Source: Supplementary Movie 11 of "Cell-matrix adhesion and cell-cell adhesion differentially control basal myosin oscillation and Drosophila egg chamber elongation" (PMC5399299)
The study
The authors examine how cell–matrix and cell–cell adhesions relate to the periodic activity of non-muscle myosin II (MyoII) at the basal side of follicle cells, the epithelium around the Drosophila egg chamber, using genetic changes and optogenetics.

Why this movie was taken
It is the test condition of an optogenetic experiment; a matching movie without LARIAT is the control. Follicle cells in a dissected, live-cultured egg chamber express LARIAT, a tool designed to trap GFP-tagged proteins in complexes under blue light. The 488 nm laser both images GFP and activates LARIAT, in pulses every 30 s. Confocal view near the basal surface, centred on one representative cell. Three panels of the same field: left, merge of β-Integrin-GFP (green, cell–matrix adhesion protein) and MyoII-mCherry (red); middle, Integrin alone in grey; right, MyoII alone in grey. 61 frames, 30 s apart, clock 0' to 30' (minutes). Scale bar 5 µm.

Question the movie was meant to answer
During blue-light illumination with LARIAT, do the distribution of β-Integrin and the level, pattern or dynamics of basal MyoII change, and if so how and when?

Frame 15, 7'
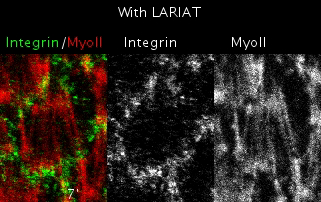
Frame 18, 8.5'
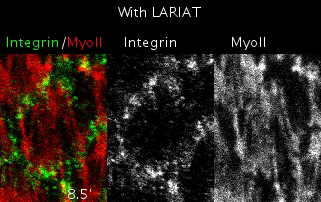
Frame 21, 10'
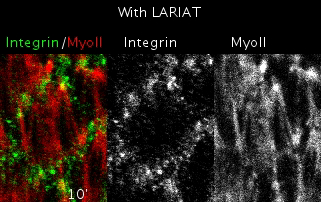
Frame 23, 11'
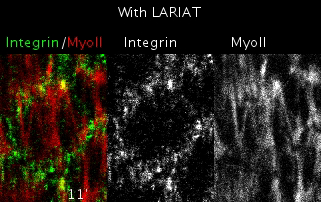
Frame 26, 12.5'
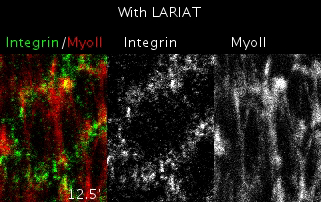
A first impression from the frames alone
The surviving bundles are those lined up with a strand across the cell border. Seen: a MyoII spot at the edge of the upper neighbour's patch (about 7-8.5') sharpens into a short rod by 10-11', persists, and by 17-19.5' is nearly continuous with the cord. The cord's upper half then brightens while the neighbour's part dims. The opposite side strand similarly lines up with a thin strand in the neighbour around 23-26.5'. Inference: cross-border coupling, probably through cadherin junctions, may carry load when integrin anchorage is disturbed and so stabilise those bundles, making the tissue switch from matrix-anchored sheets to cell-to-cell cables. Parallel arrays align by default, so chance alignment is a real alternative.

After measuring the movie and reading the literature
Aligned myosin cables across one cell border
In one fly egg-chamber cell under light-induced integrin clustering, one of two lasting myosin cables lined up with a strand in the next cell, but the other lasted mostly without a visible partner, so alignment cannot be shown to decide which cables survive.

The tests that would decide the claim could not be run: cutting the neighbour's strand, cadherin and actin imaging at strand ends, and lifetimes over many cells. The small lifetime test that could be run does not support it.

The proposal was that, as light clusters integrin in follicle cells, the surviving myosin bundles are those joined end-to-end with a strand in the neighbouring cell. Here there are two surviving bundles in one cell, and one of the two is clearly aligned.

That one, the central cord, is real. I corrected three jumps of the whole field. Between 15' and 18' the cord's upper part moved from x 52 to 45, close to the neighbour's rod, and its contrast rose from 25 to 45, then 77 by 19.5', while the rod faded. This preceded the last jump. It stayed within 2 pixels of its predicted partner in seven of seven later windows, which favours a real link, although these are repeats of one pair. The link was not new: a strand already crossed that border at 1.5-3'.

The other survivor does not fit well. Followed upward, the side strand had no clear partner in nine of twelve windows, an ambiguous extension at 18-20.5', and a partner at 23-28' no stronger than many random starts give. That came after a jump exposed more neighbour.

Alignment did not clearly protect either. At 2.5-5.5' the one paired strand faded as traced, though the tracer slipped; one of two unpaired strands survived. At 8-10.5' the paired strand survived against one of two unpaired, which leans towards the proposal. A lower-right strand that seemed continuous inside the cell faded, and the cord's middle dimmed at 4.5-9' between bright strands. With fibres this parallel, random placement finds a partner in 20-70% of cases.

None of five other movies showed the pattern by eye, but they contain too little neighbouring cell for a fair test.

The paper shows this cell in Fig. 7c and plots falling myosin; I found no comment on alignment, nor in Fig. 8 or Supplementary Figs 10 and 11. The nearest opened paper, PMC7174421, already shows that normal follicle stress fibres form supracellular lines, presumably anchored by cadherin.

My inference is that thinning of the myosin sheet exposes ordinary aligned fibres. What could be new is one cord re-forming in line with a neighbour's strand: a single case, cause unknown.

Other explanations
1. Cross-border load sharing selects the survivors: about 7%. For: cord alignment and timing; 8-10.5' set. Against: a survivor largely unpaired; a continuous lower-right strand faded; cord dimmed at 4.5-9' between bright strands. Required cuts cannot be run.
2. Real end-to-end coupling, normal and not selective: about 45%, overlaps with the main reading. For: PMC7174421. Against: untested here.
3. View or focus change makes the links: about 15% for the cord (its change began before the 20' jump), about 50% for the late side-strand link (neighbour newly exposed).
4. Out-of-phase myosin pulses explain 'cord brightens as neighbour dims': about 50%. For: basal pulses are established in this tissue. Against: one exchange only; r = 0.24 between rod and cord top from 9', no anti-phase.
5. The side strand is stabilised by the lateral cell margin: about 35%. For: it runs beside the left integrin margin. Against: no membrane marker.

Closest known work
PMC7174421 (opened by passages; 2020): nearest. Same tissue and basal face; stress fibres form dorsal-ventral supracellular lines through filopodia anchored in neighbouring cortexes, presumably by E-cadherin junctions, with tissue-scale recoil after cuts. Same: cross-border alignment and cadherin-based coupling. Differs: integrin undisturbed, survival not scored in what I read; it also reports little Myo-II at the contact zone. Left as new: only one cord re-forming in line with a neighbour's strand during integrin clustering, a single unproven case.
PMC7263567 (opened by passages): integrin-null cells lose stress fibres and gain tricellular whip-like structures and protrusions. Differs: chronic loss, no partner-dependent survival in what I read.
PMC4759631, PMC12448320: titles and abstracts only.

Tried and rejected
Unregistered kymographs: field jumps give false shifts. Straight extrapolation of the cord: unstable before 7', failed at 19'. Fixed-path kymographs: left the strands. Fixed-site side-strand partner: gave 17-25 at 0-4' from a ridge not on the traced strand, so replaced by tracing. Rod-cord correlation: autocorrelated, inconclusive. Survival by pairing: run, but only 3 strands per set and one tracer slip. Pairing in other movies: too little neighbour.

